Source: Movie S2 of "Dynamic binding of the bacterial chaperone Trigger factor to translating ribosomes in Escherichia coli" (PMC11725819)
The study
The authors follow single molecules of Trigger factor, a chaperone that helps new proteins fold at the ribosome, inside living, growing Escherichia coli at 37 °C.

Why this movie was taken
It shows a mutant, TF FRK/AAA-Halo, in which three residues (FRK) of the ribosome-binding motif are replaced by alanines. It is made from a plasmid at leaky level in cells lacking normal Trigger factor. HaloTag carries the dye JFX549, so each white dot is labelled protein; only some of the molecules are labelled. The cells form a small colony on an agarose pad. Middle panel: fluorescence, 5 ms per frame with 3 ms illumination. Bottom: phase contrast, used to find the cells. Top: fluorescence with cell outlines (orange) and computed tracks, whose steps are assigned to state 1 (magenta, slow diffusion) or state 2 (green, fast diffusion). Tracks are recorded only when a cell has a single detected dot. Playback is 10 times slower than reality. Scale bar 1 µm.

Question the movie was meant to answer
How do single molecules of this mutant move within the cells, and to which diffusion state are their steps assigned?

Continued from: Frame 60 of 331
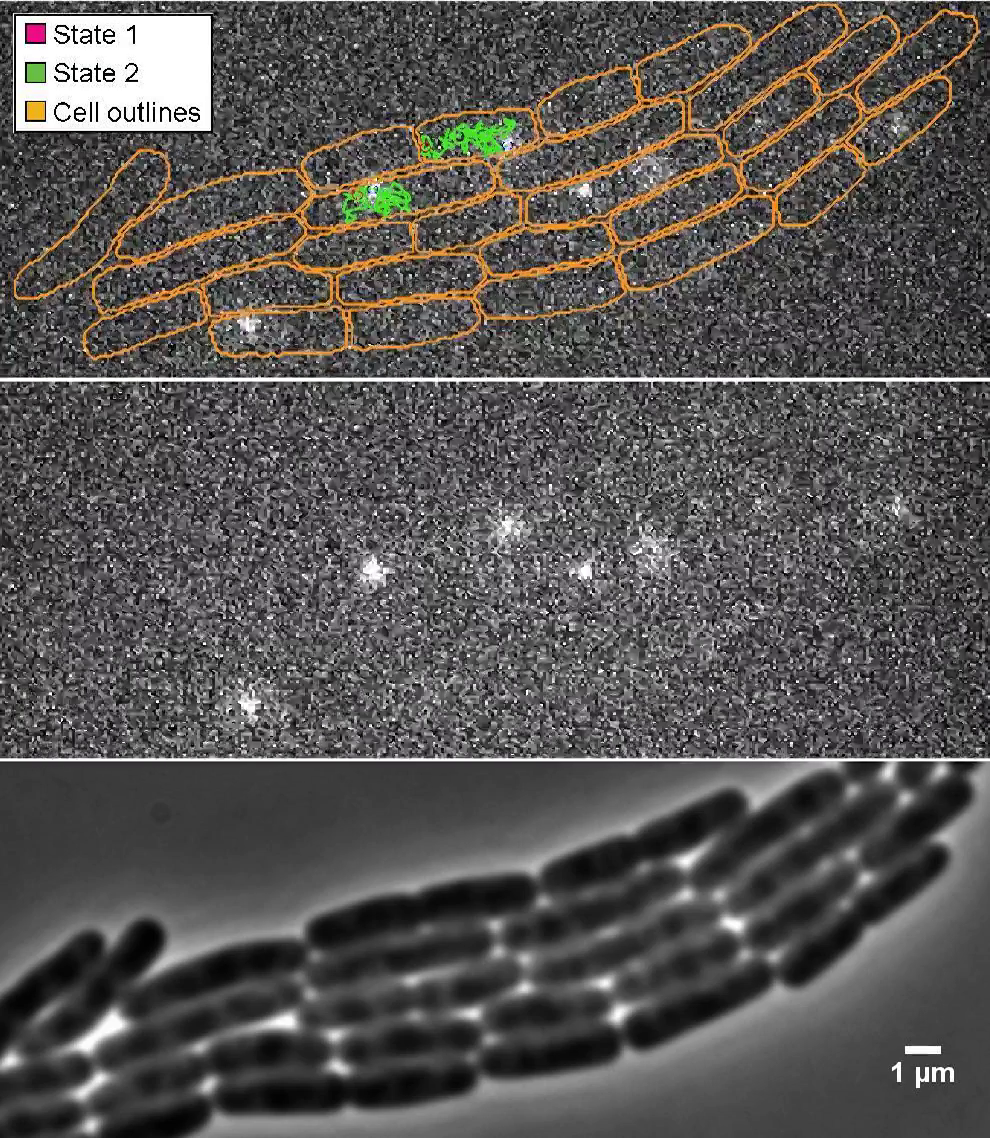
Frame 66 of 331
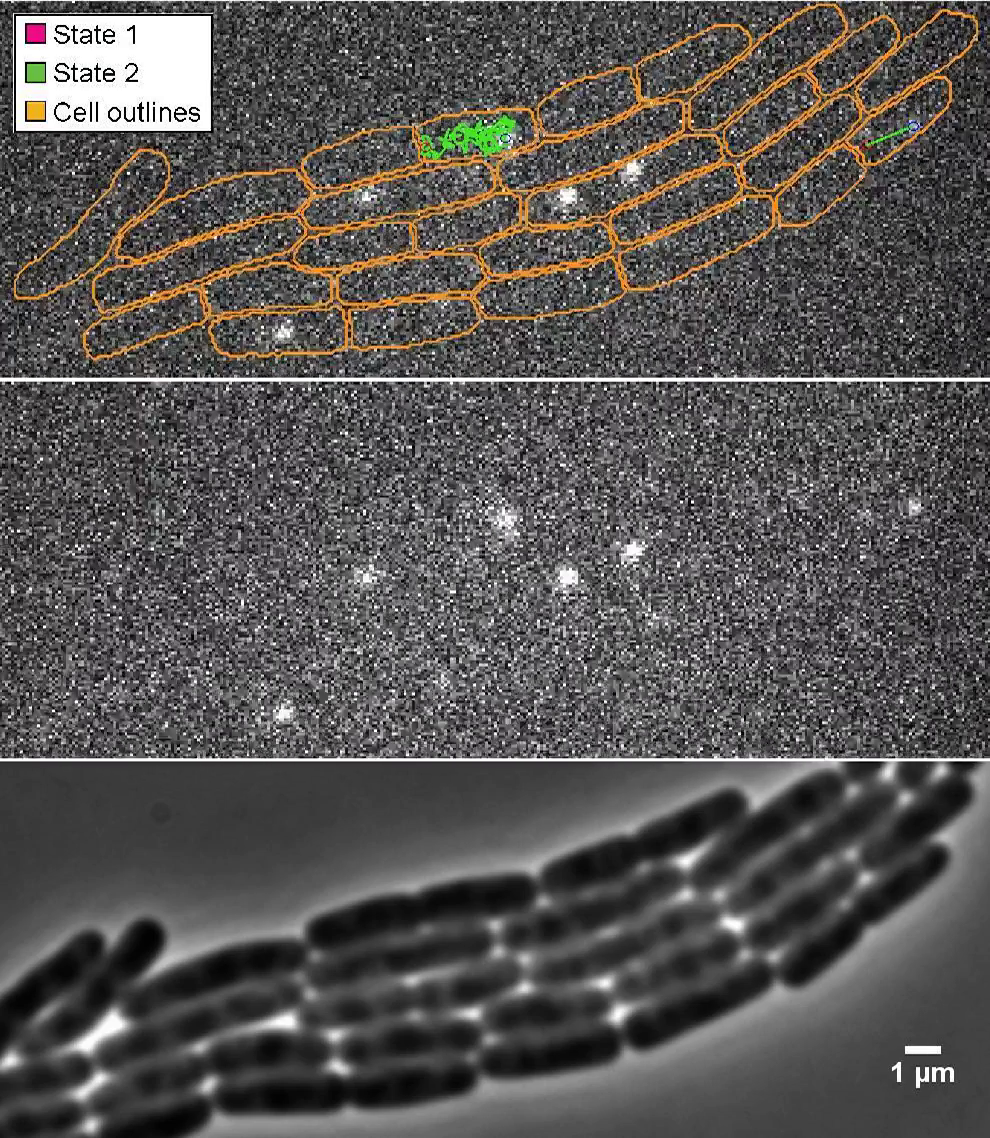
Free diffusion still describes the mutant chaperone over this 30 ms: every drawn step is state 2, with no state 1 molecule and no switch. The second-row molecule's long track ends, but the molecule is not bleached. It fades over about 10 ms to a faint blur, then reappears as a dim spot close to where it was, so it most likely left focus briefly, though a blink is possible. Track length here therefore measures time in focus and not the lifetime of a free or bound state.

The upper-row molecule advances little along its cell, about 0.5 µm, but crosses most of the cell's width, so it is not held there. The untracked bottom-row one shifts about 1 µm. The mid-colony pair stays 1.5-2 µm apart, moving independently, again with no sign of a stable dimer.

At the right end, a faint molecule gains a state 2 step of about 1.4 µm in 5 ms. That is large even for free protein, so it may be a mislink with another dim molecule or noise.

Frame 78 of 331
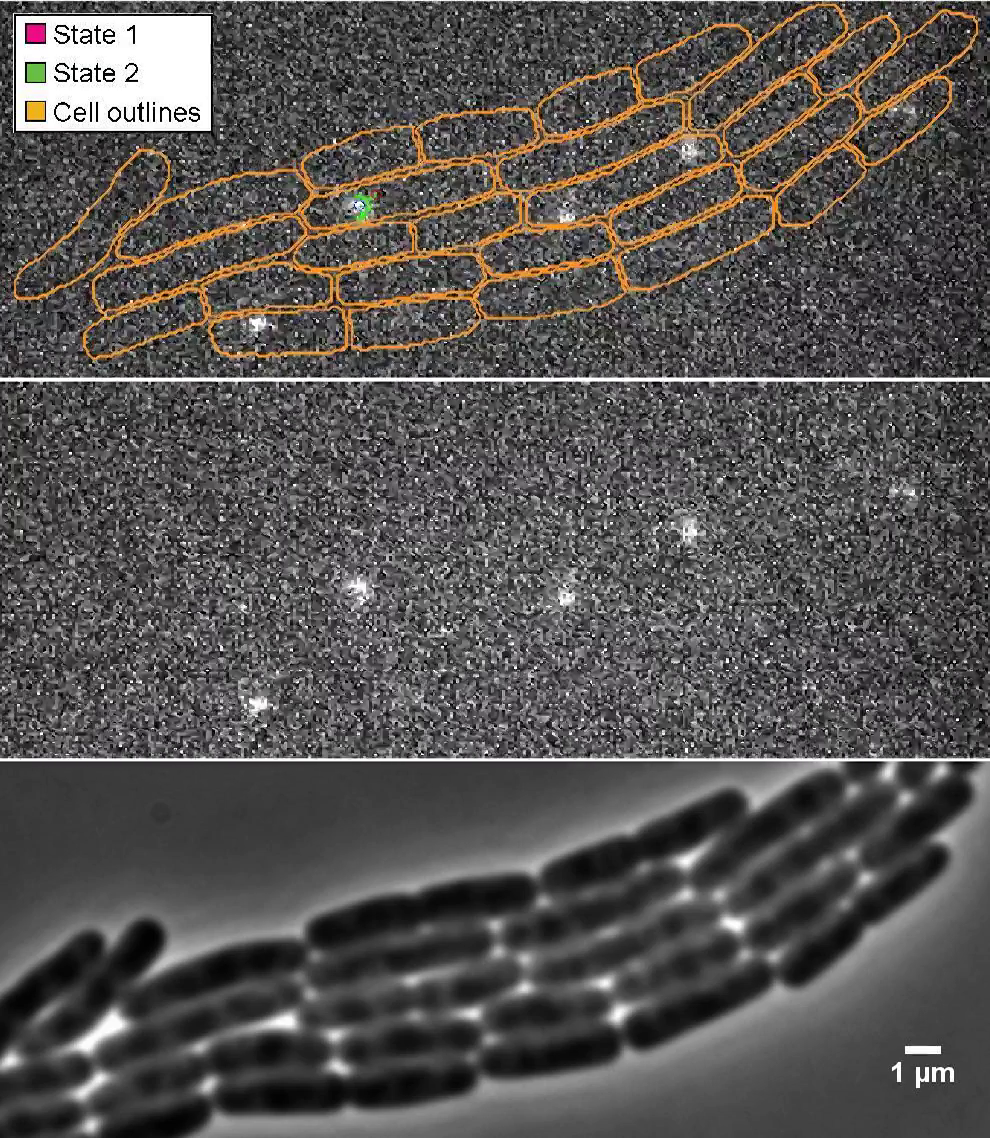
Free diffusion still dominates over this 60 ms: every new step of the mutant chaperone is state 2, with no state 1 molecule and no switch. The upper-row molecule is still compact and clear near its cell's end, then vanishes within about 10 ms and does not return over the next 30 ms. Its dye probably bleached after some 350 ms of uninterrupted fast motion, though a blink or rapid defocus is possible.

The second-row molecule is tracked again, supporting a brief loss of focus earlier. It stays within about 0.6 µm but keeps moving in state 2, unlike the earlier stationary molecule.

In the mid-colony cell the pair's separation doubles to nearly 4 µm, mostly because one partner travels toward the far pole, further weakening the case for a stable dimer. The right-end track gains more state 2 steps before ending, so that dim spot was probably a real molecule rather than noise, although its first long step remains doubtful.

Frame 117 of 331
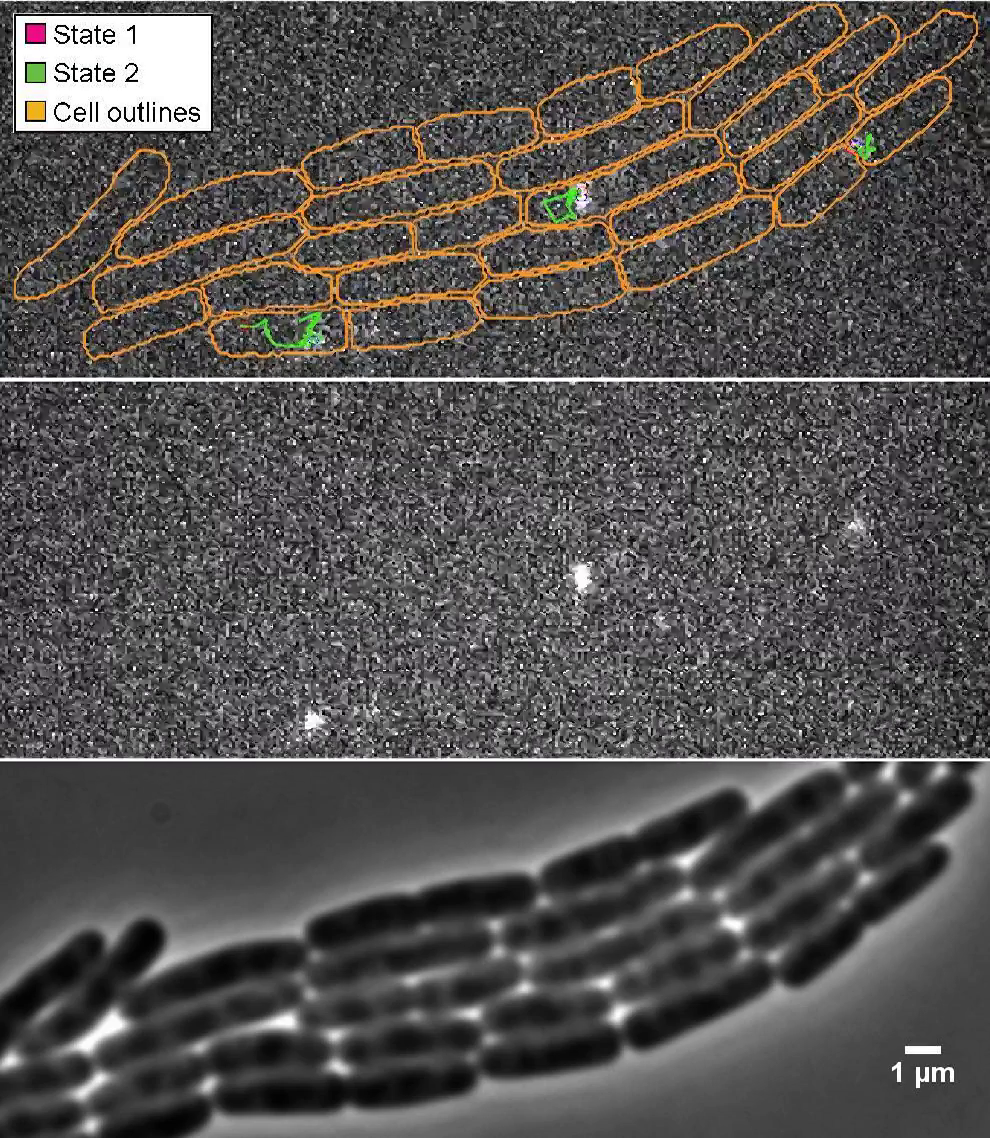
Free diffusion still governs the tracked mutant chaperone over this 195 ms: the three molecules tracked at the end have essentially state 2 paths. The mid-colony pair loses one member about 100 ms in, last seen more than 3 µm from its partner, probably to bleaching, although loss of focus would look similar. The survivor, now alone and therefore eligible for tracking, proves to be in state 2 and roams about 1 µm in one part of the cell.

The bottom-row molecule finally gains a track, and state 2 steps support the earlier inference that it is free. It travels over 1 µm toward one end of its cell, then lingers there for roughly 100 ms while still crossing the cell's width, which is weak evidence for binding.

The second-row molecule disappears within one exposure and stays dark for about 150 ms, suggesting bleaching. A dim right-end molecule reappears with a short state 2 track. No tracked state 1 motion is seen. However, a bottom-row cell toward the right end holds two fixed, untracked signals at its edge, each about a fifth as bright as the earlier state 1 dot and clear only when exposures are combined. They may be immobile chaperones out of focus or unrelated fluorescence, so the tracks alone cannot exclude an immobile minority.

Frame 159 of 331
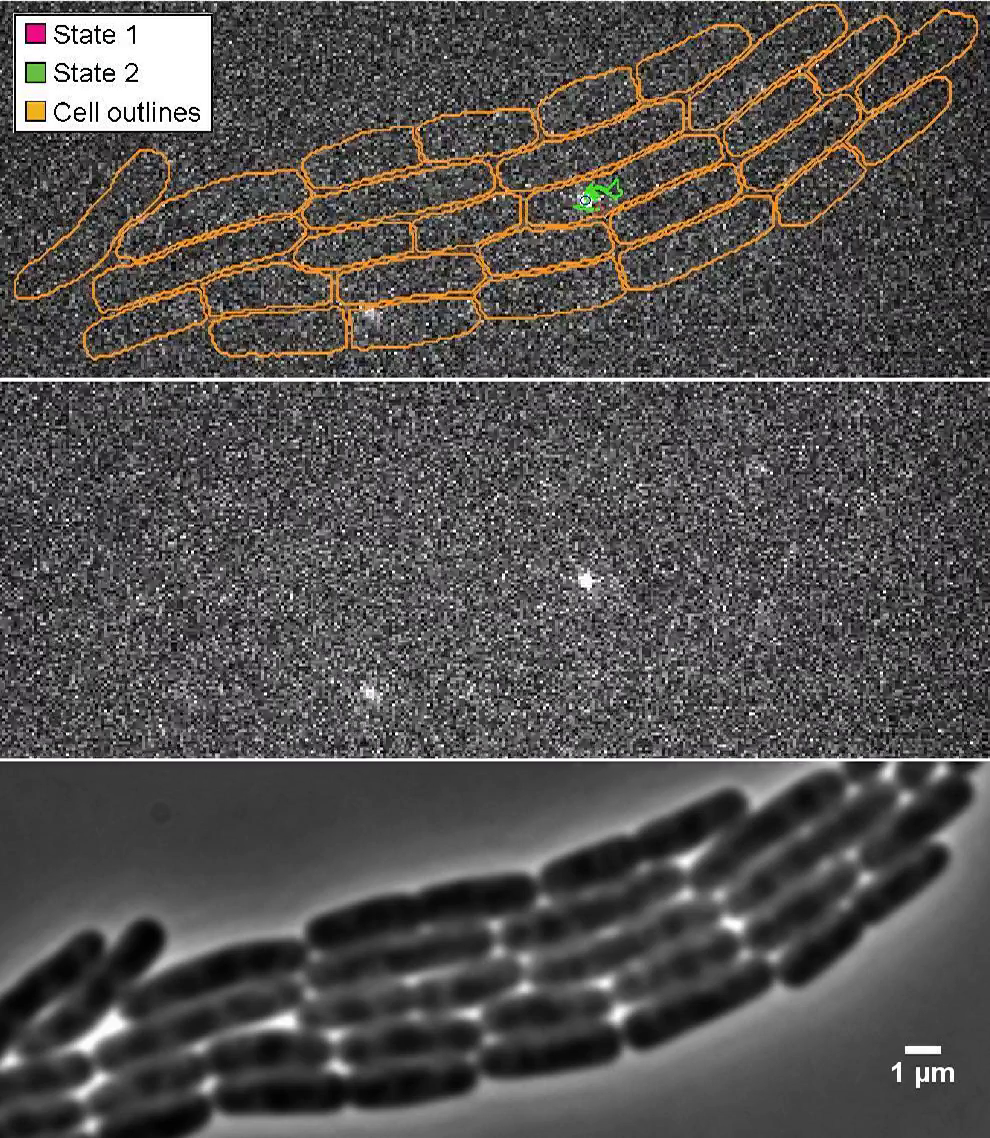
Free diffusion continues over this 210 ms: every drawn step is state 2, with no state 1 motion. The mid-colony survivor shuttles over about 1.4 µm of its cell. It blurs, its track ends, then it sharpens and starts a new state 2 track, so one chaperone has probably been recorded as two fragments because it moved in depth.

The bottom-row molecule probably passes into the next cell. About 85 ms in it reaches the boundary and is just beyond it 5 ms later, then works up to about 1.5 µm further in before turning back. A similarly bright dot is present in every exposure throughout, and the largest step at the crossing, about 0.6 µm, is ordinary for this protein. A separate, fainter molecule is visible in the neighbour at the same moment, so the bright dot is not that one coming into focus. Phase contrast shows the two cells nearly continuous, so the division septum is probably not yet closed, and the earlier lingering was not at a sealed pole. Bleaching of one molecule just as another lit up remains possible but needs a close coincidence. Two dots in the neighbour would also explain why the bright one gains no track there.

One of the two dim fixed signals goes dark abruptly, as a single dye would. The dim right-end molecule is lost.

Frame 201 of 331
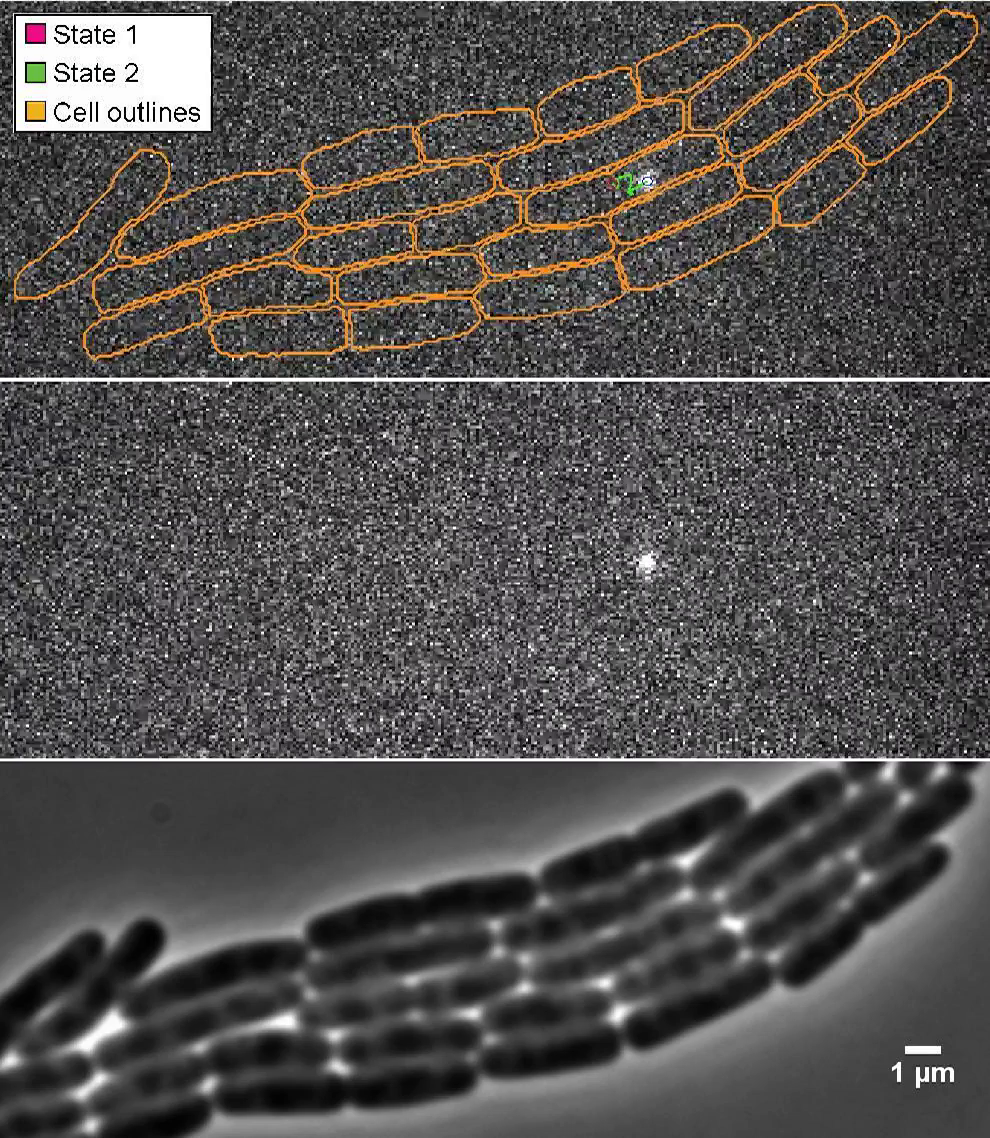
The mid-colony survivor keeps diffusing as a free chaperone and now moves past the middle of its cell, ending about 1.8 µm closer to the other pole after roughly 210 ms. Its drawn steps are essentially all state 2, with no stationary spell that would suggest attachment. Late in the interval its track spans about 2.4 µm, so its earlier confinement was probably the chance doubling back of random motion and not a barrier or tether.

The molecule dims, sharpens, and later spreads into a broad spot before becoming compact again, probably because it moves in depth and during the exposure. Its long track gives way to a new state 2 fragment that is probably the same chaperone. The record again shortens one free path.

In the bottom row the bright molecule beyond the cell boundary at last gains a track, and its few steps are state 2, so it is moving freely on that side too. About 35 ms into the interval it vanishes within one exposure, probably by bleaching. The fainter second molecule in the same cell outlasts it, blurred near the far end, then is lost as well. Their coexistence shows that the faint blur is not the bright molecule sinking out of focus.

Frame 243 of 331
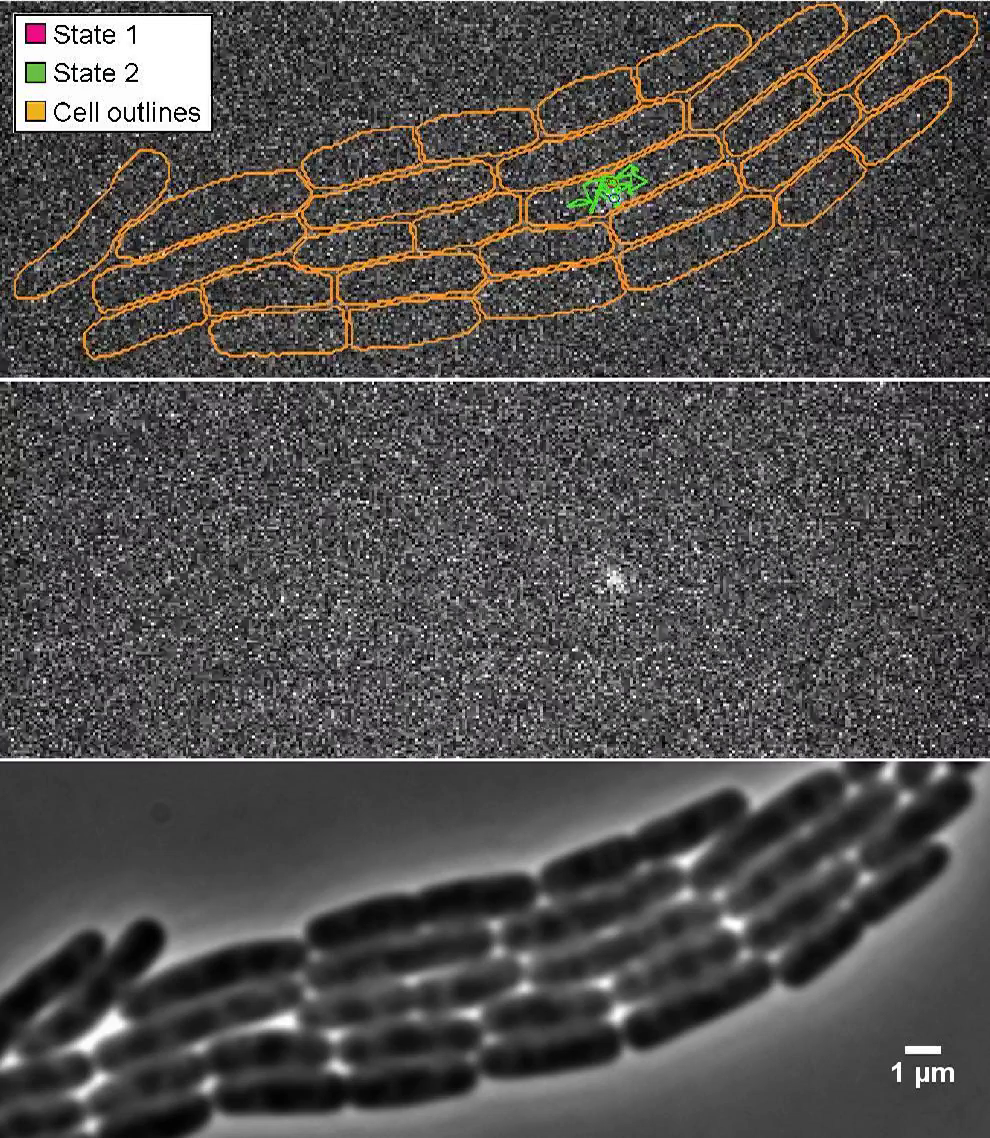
The mid-colony survivor keeps searching the cytoplasm as a free chaperone. It first runs about 2.3 µm back through midcell in roughly 85 ms, then wanders and finishes about 1 µm from where the interval began. Its continuing track now spans about 2.4 µm along the cell and much of its width. The new steps are essentially all state 2, and they form no compact cluster. A ribosome attachment lasting around 100 ms should have left such a cluster, though contacts of a few milliseconds would be missed.

Having passed the middle in both directions, the molecule shows that no closed septum or other barrier divides this cytoplasm. It fades to a faint spot, then brightens and broadens, probably from motion in depth and during the exposure, yet this time the track survives.

In the cell just below the survivor's colony-left end, a dimmer dot flickers in and out for about 100 ms, always within roughly half a micrometre, and is never tracked. It is probably one molecule near the cell edge. Slow movement with blinking or motion in depth could explain it, so it is a possible but unassigned bound chaperone.

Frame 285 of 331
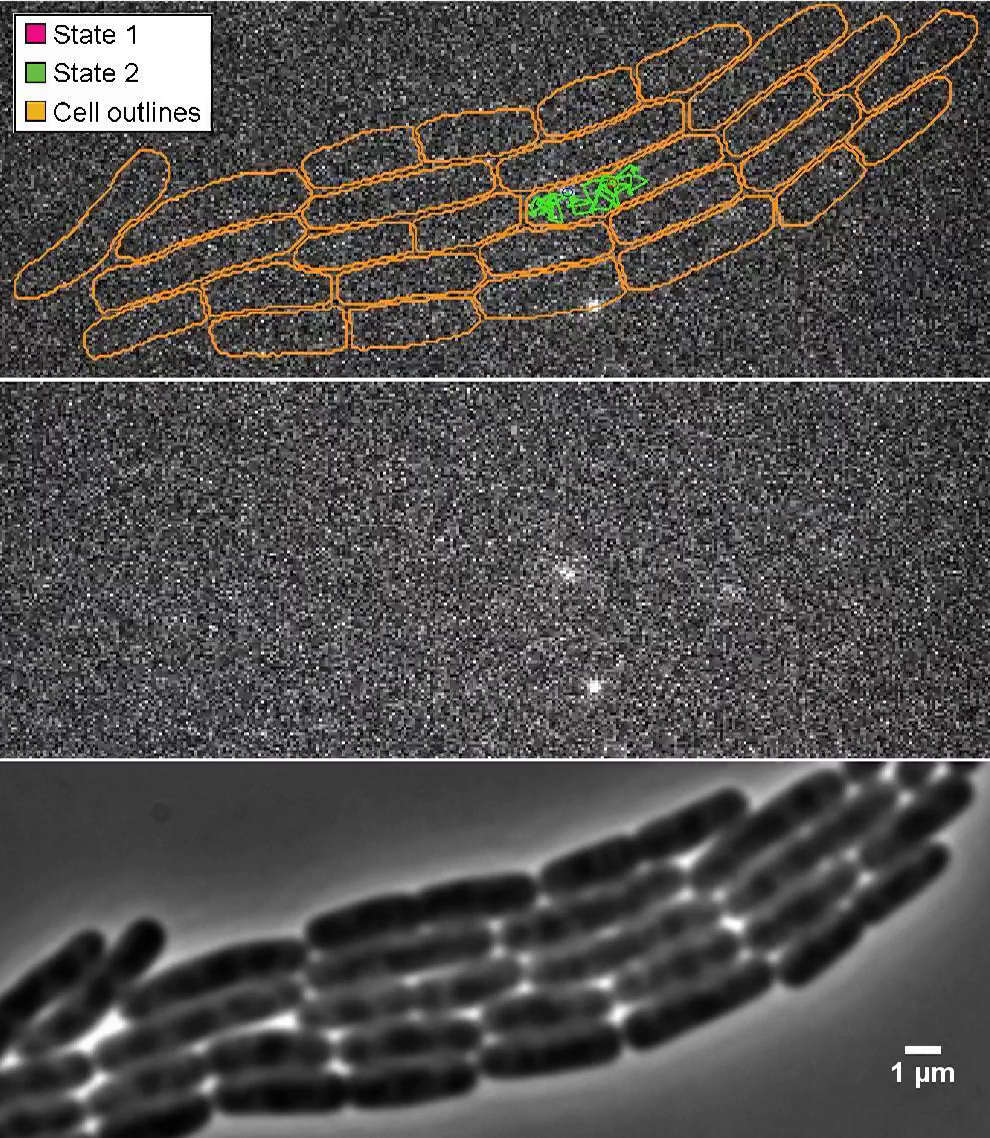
The mid-colony survivor travels about 2 µm to the pole of its cell nearer the colony's left end, explores it, and leaves again, as a free chaperone would in a closed cytoplasm. It reaches the polar region within roughly 40 ms and spends about 150 ms there, yet its path keeps filling the region along and across the cell, and every visible step is state 2. It then moves out and ends about 1 µm back from the pole, some 35 ms after last touching it. The lingering therefore fits reflection by the cell end better than attachment to a ribosome or polar structure; contacts of a few milliseconds remain possible. The track now spans about 3.5 µm of a cell nearly 6 µm long, extending the evidence against a tether.

At the end, a sharp dot appears in a bottom-row cell and holds its place over two exposures, with a faint blur in a neighbouring cell to the right. These molecules probably came into focus or left a dark dye state. Neither is tracked yet, and two exposures do not establish binding.

